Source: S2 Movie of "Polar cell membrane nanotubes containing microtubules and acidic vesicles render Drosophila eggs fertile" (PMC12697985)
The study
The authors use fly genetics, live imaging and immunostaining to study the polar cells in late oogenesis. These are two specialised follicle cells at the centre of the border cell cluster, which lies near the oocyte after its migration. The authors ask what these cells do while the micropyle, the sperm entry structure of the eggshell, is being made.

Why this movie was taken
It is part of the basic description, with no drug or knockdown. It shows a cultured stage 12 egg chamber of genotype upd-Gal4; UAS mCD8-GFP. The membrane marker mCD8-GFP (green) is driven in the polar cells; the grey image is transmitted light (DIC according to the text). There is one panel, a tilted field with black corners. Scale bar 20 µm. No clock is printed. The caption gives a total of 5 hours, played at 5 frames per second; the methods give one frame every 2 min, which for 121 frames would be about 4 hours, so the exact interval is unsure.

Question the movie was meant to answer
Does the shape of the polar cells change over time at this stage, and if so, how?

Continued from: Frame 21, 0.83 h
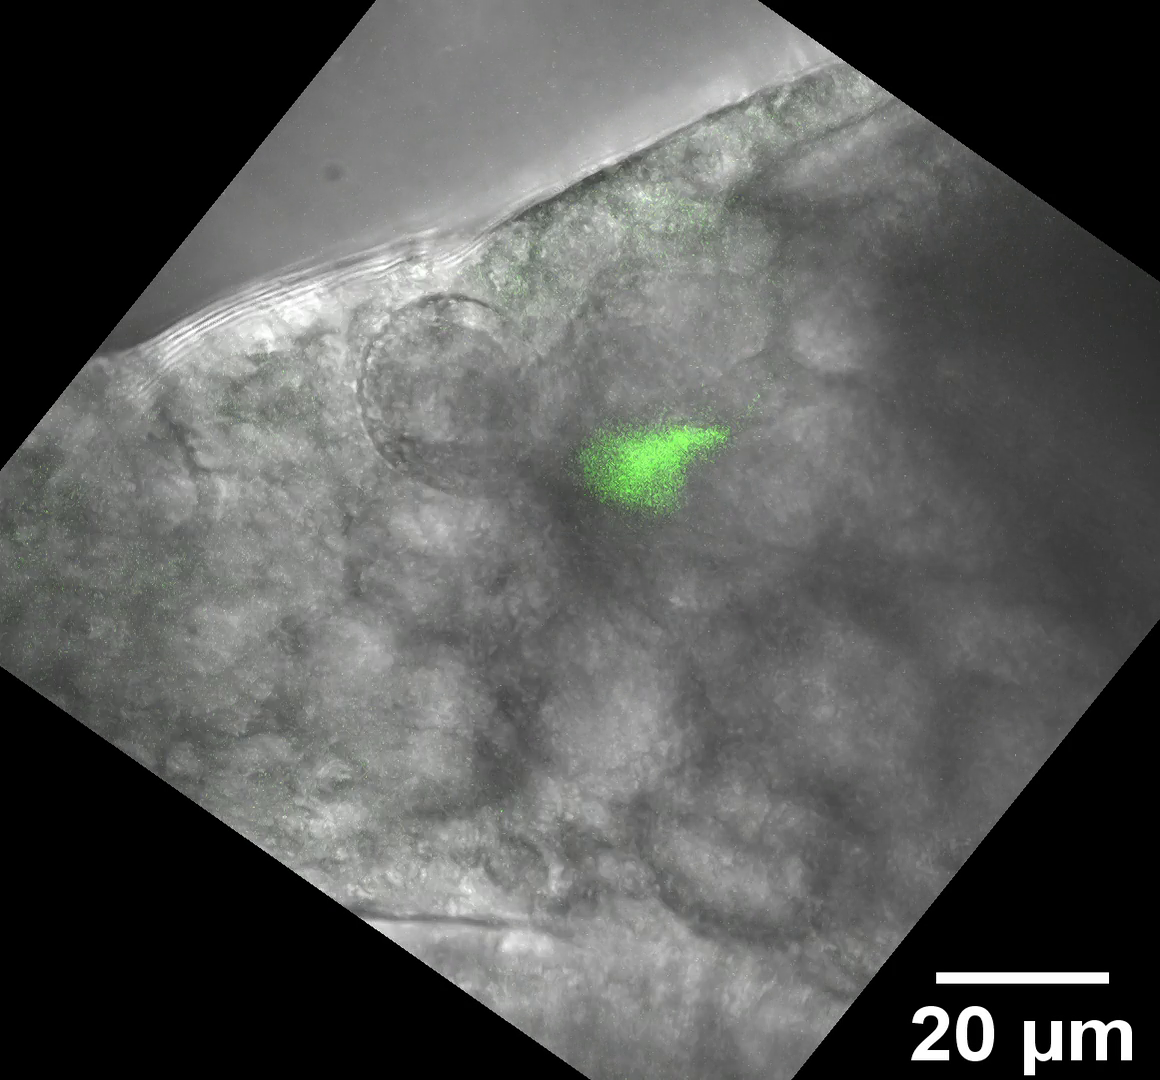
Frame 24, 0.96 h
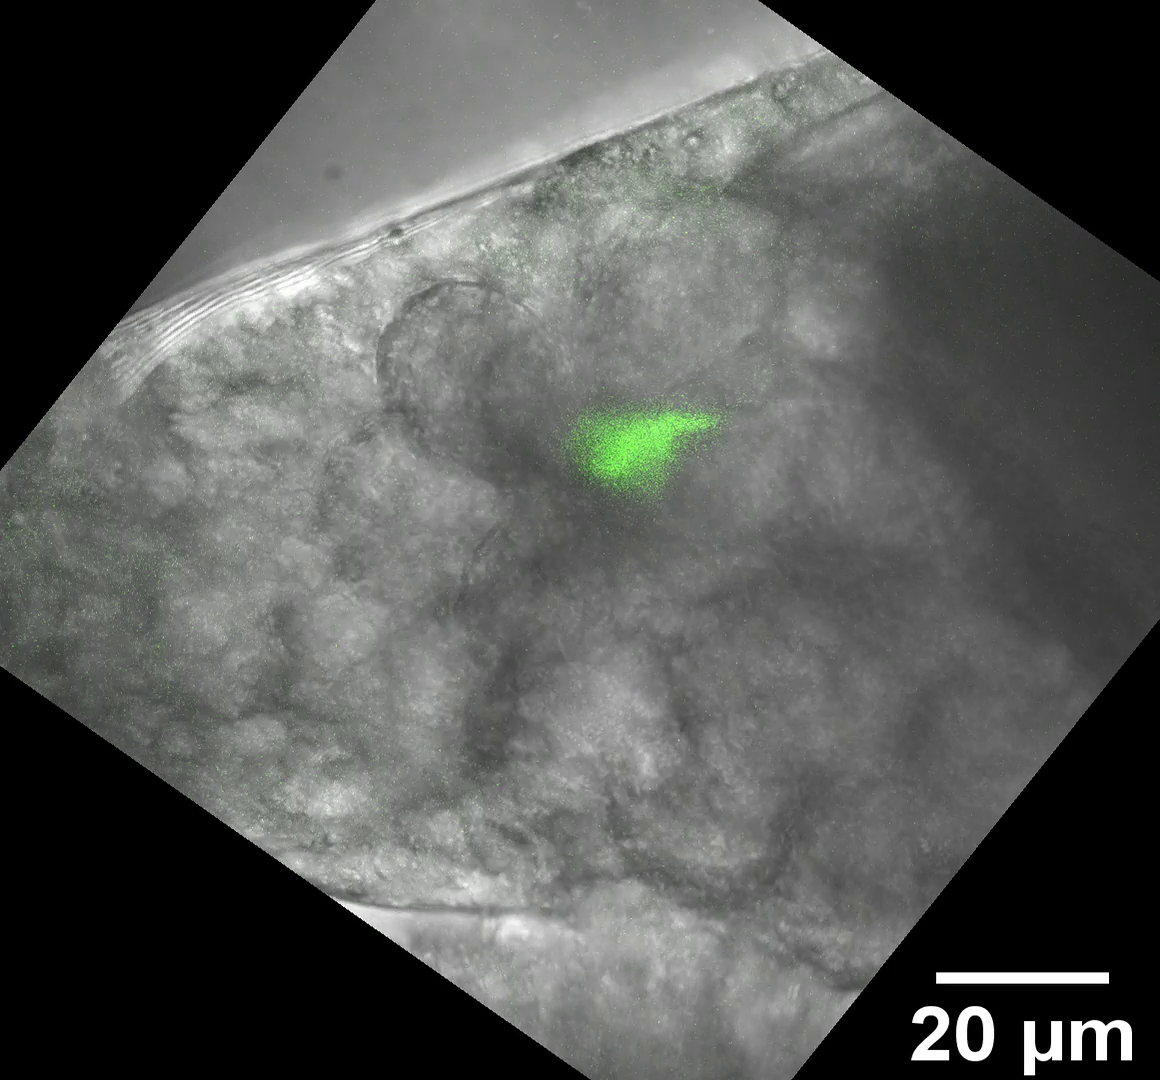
The polar cells still show no net elongation: body plus taper spans about 18 µm, within measurement error of the last note. The body now narrows more gradually into a thin, straight taper and looks more wedge-shaped. This could be a modest redistribution of cell volume toward the process, but a new optical slice would give the same outline. Of the mCD8-GFP-labelled thread, only scarce points remain beyond the taper, so its state stays unknown.

The pair moves about 2 µm, mostly toward the chamber surface, while the surface itself shifts outward and its shallow notch flattens, so rolling or relaxation of the whole chamber explains the movement best. The round nurse cell profile moves the opposite way along the surface, bringing its far edge about 3 µm closer to the pair. Compaction of nurse cell remnants might do this, but its rim has opened and a second compartment has appeared beside it, so a changed section is likelier. The nuclear identity I favoured is therefore less secure.

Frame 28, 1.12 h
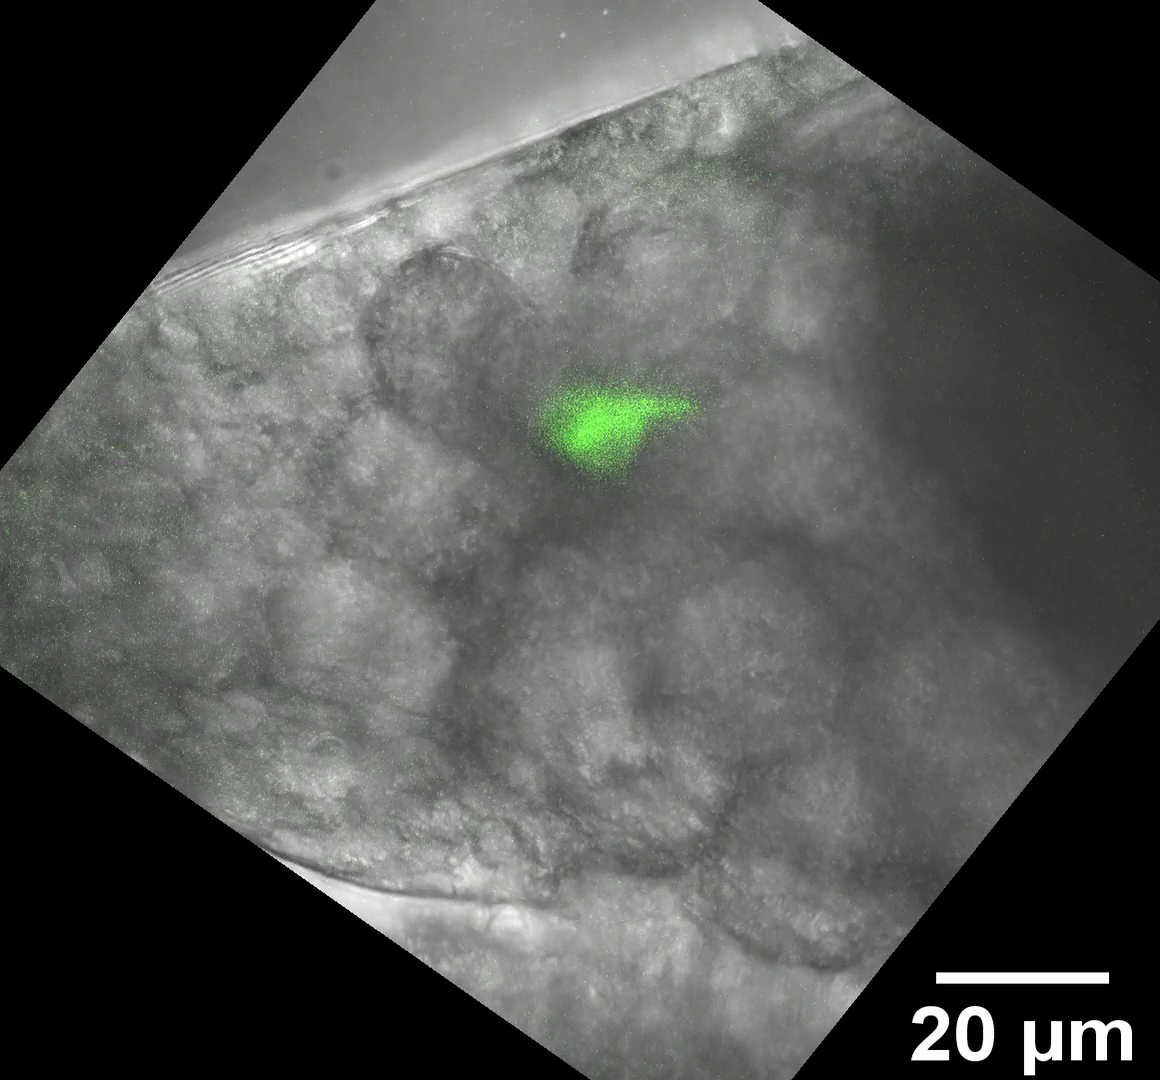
The polar cells are carried along with the chamber while their shape holds. Body plus taper spans about 19 µm, no measurable change from 0.96 h, and the wedge-shaped outline seen then persists, so it is not a one-frame effect. The pair drifts about 4 µm, gradually, away from its tip side and toward the nearby chamber surface. That surface moves outward by about 3 µm and the opposite edge shifts the same way, which fits displacement of the whole chamber better than swelling or polar cell migration. The thread is not visible beyond the taper, so its length remains unknown.

The neighbouring nurse cell profile travels in a similar direction and its rim becomes fuller again at about 22 µm, so its earlier opening was probably a change of section, not compaction. The uniformly dark region some 20 µm beyond the taper is probably the yolk-dense oocyte. If so, the pair's polarity points toward the oocyte, where the micropyle will form, though contact is not shown.

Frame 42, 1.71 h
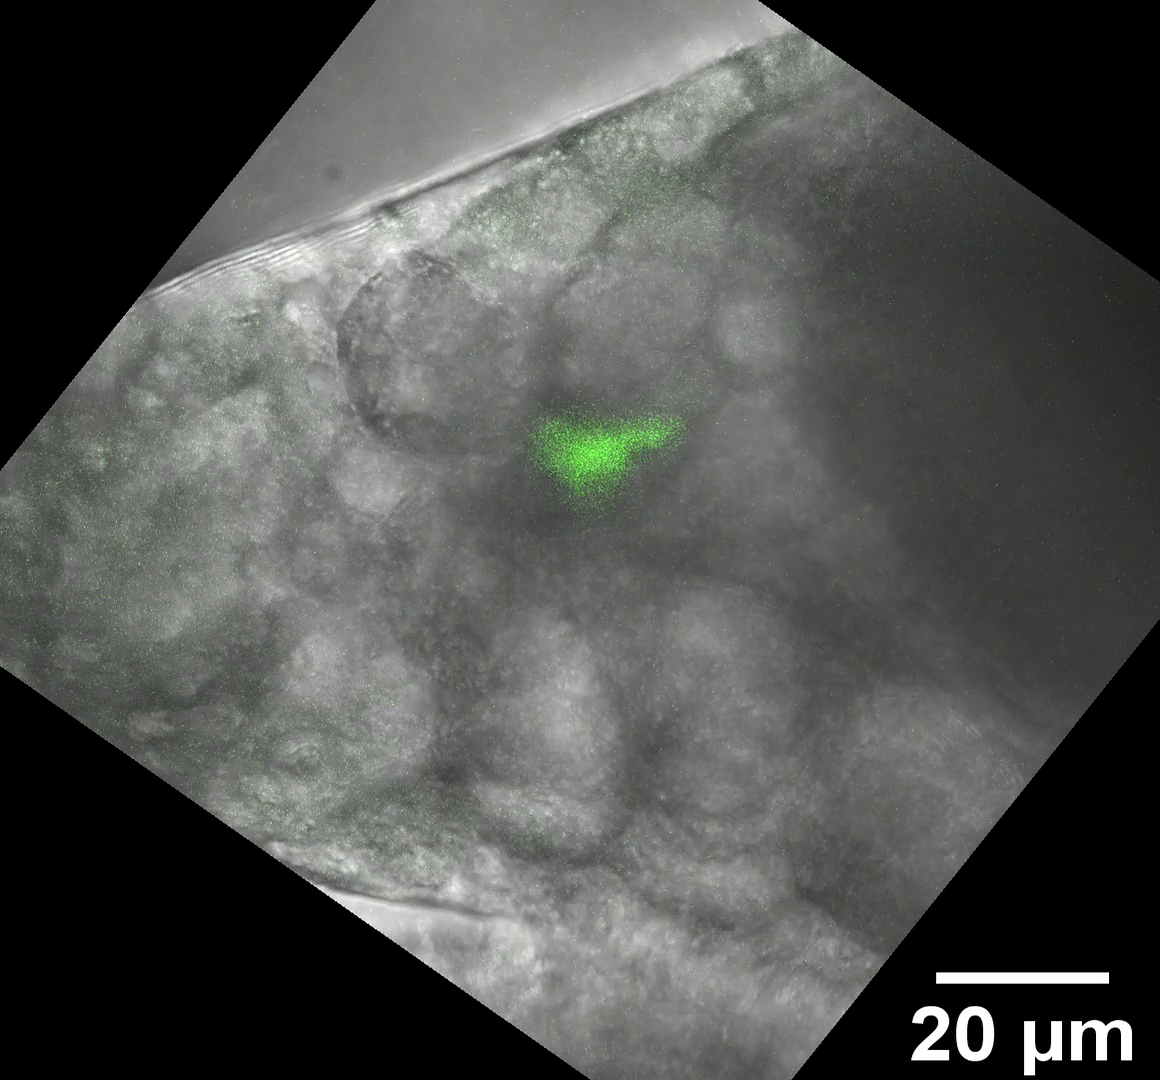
The polar cells redistribute around the base of their process without lengthening it. From about 1.2 h the pointed wedge gives way to a blunt, nearly parallel-sided finger, with a sharper notch below it by the end. Body plus finger spans about 17 µm, if anything a little less than before, while the mCD8-GFP signal dims, so a shifted section may contribute. Because the new outline persists for half an hour, real remodelling is also plausible.

A very faint mCD8-GFP thread returns beside the finger. It leaves near the finger's upper flank and runs toward the labelled surface cells, about 30–40° off the finger's axis, to roughly 10–14 µm beyond its tip. It resembles the early thread in course, so that thread was probably only out of focus. Thread and finger are then separate structures, although the thread could also be a membrane of another cell.

The pair first moves slightly toward the chamber surface, then about 4 µm back, while the nearby surface stays almost in place. The finger's tip also comes about 3 µm closer to the junction between rounded profiles on its oocyte side. With no gain in length, that means the pair as a whole shifts relative to tissue ahead, or the section changes. Several nurse cell remnants change outline, through remodelling or depth.

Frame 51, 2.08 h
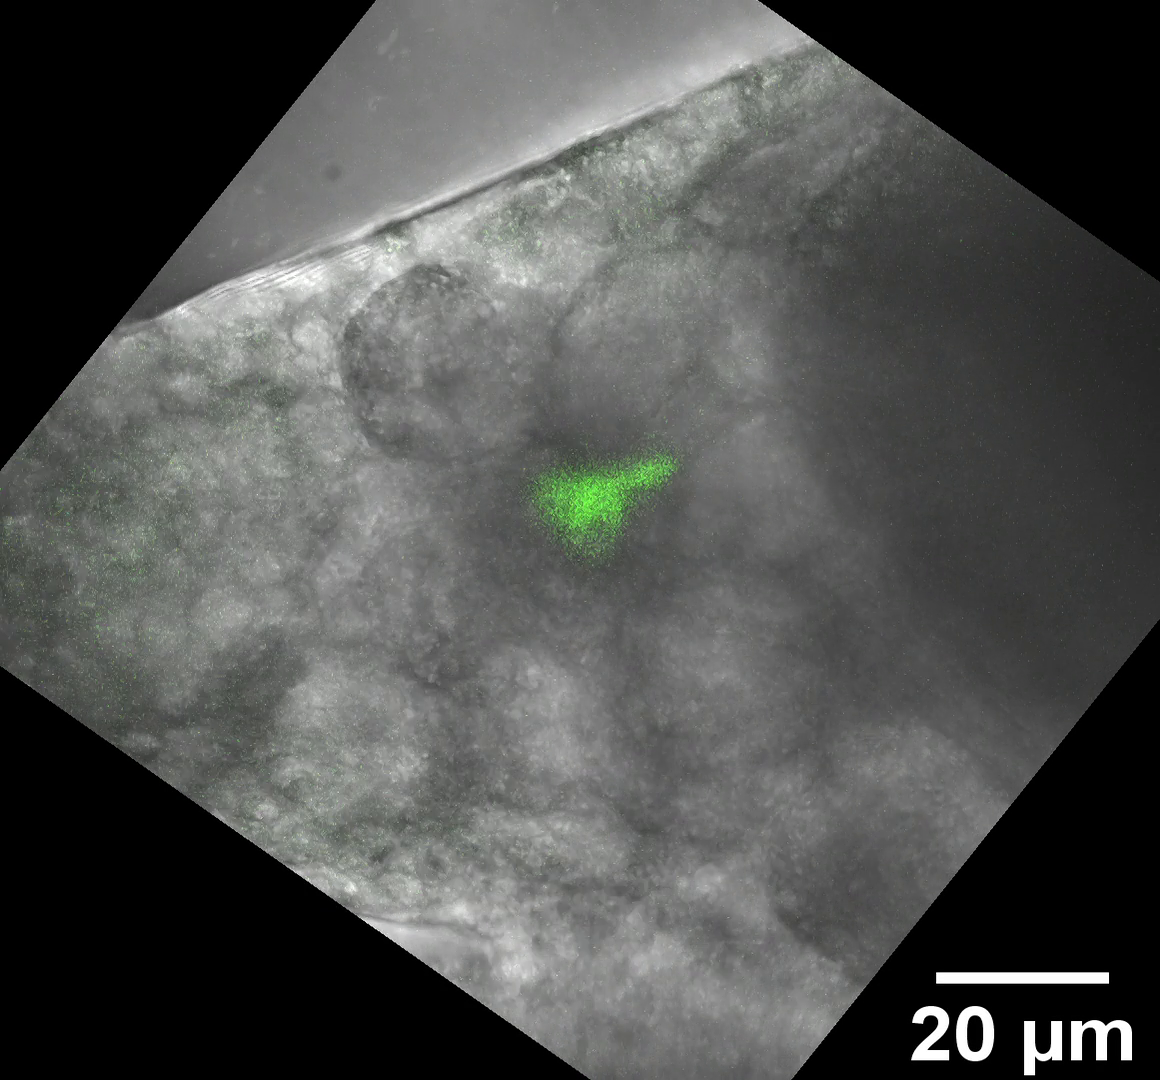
The polar cells keep their body-plus-finger form and still do not lengthen: the whole pair spans about 17 µm, as before. The finger stands out more clearly from a body that has become roughly triangular, and points slightly more toward the nearby chamber surface. This separation builds gradually, so modest remodelling is possible, but rotation of the pair would give the same outline. The thin thread is barely detectable, still running off at an angle to the finger and toward the surface cells, so the finger has not replaced it.

The pair moves about 6 µm away from that surface, slowly at first and then by nearly half the distance in the last few minutes. The surface and the large round nurse cell profile move the same way at that moment, so part of this is chamber movement. They travel only about 1–3 µm overall, however, so the pair also shifts relative to its neighbours, probably through settling of nurse cell remnants or rolling. A small round profile beside the large one gradually disappears, compatible with remnant collapse or defocus. The presumed oocyte edge shows no clear advance.

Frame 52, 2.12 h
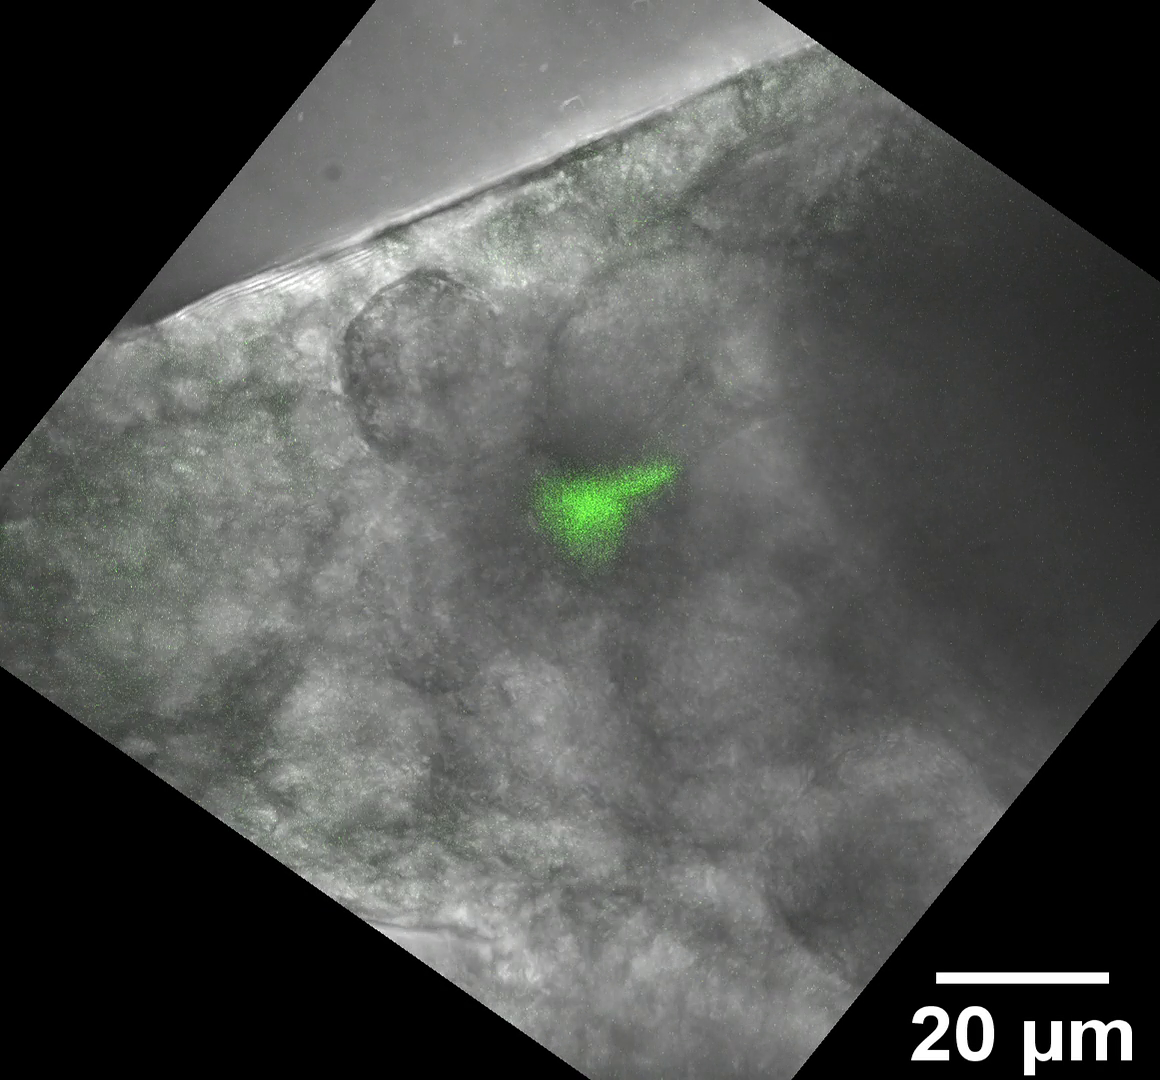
The polar cells do not visibly change form over this short interval. Body plus finger still spans about 17 µm, and the mCD8-GFP-labelled finger ends as far from the body as before, so there is no sign of elongation. The finger looks slightly slimmer and more evenly tapered, but this is no larger than the usual frame-to-frame variation. The thin thread is too faint to judge over so short a time.

The pair shifts by at most about 1 µm further from the chamber surface. The large round nurse cell profile moves by a similar small amount, while the surface itself hardly moves. The faster displacement in the last few minutes of the previous interval has therefore slowed, which suggests a brief settling or rolling of the chamber contents, not sustained polar cell movement. Part of the nurse cell profile's rim fades as another part sharpens, probably a slight change of depth.

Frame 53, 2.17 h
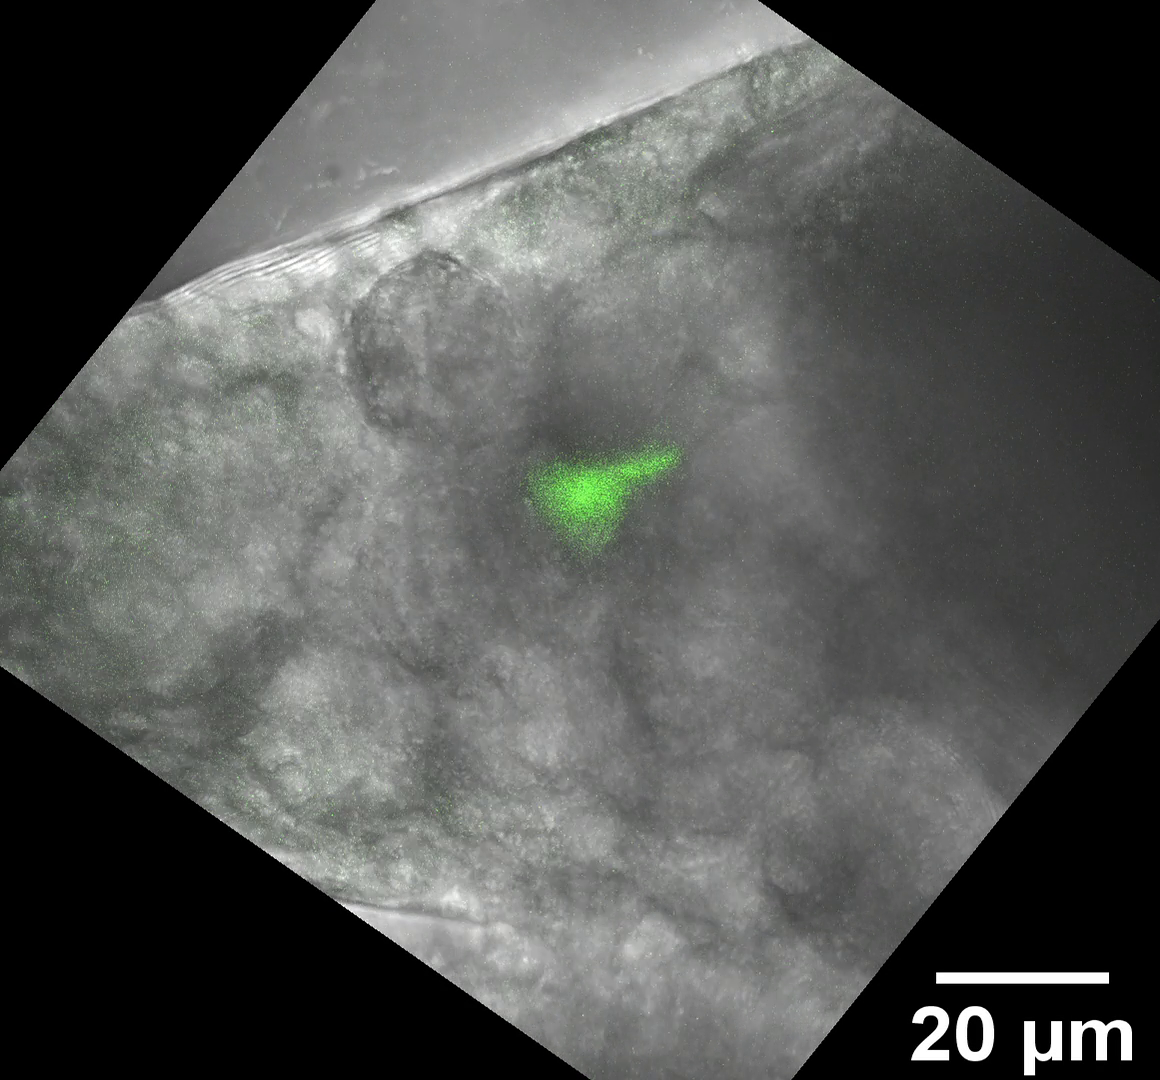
The polar cells are carried back as the whole chamber shifts, without a convincing change of shape. Body plus finger spans about 17–18 µm, within the scatter of earlier measurements. The mCD8-GFP-labelled finger looks slightly thinner and its tip a little further from the body, but a gain of 1 µm or less in about three minutes could equally come from a small tilt or a new section. The thin thread is again too faint to judge in so short a time.

The pair moves about 2 µm in the direction of the nearby chamber surface, reversing part of its earlier retreat. The large round nurse cell profile moves by the same amount, and both chamber edges shift the same way. The spacing between pair and profile is therefore kept, which points to passive transport, unlike the relative movement before 2.08 h. The profile's rim and granular interior sharpen without obvious shrinkage, so this is probably a change of depth, not remnant breakdown.

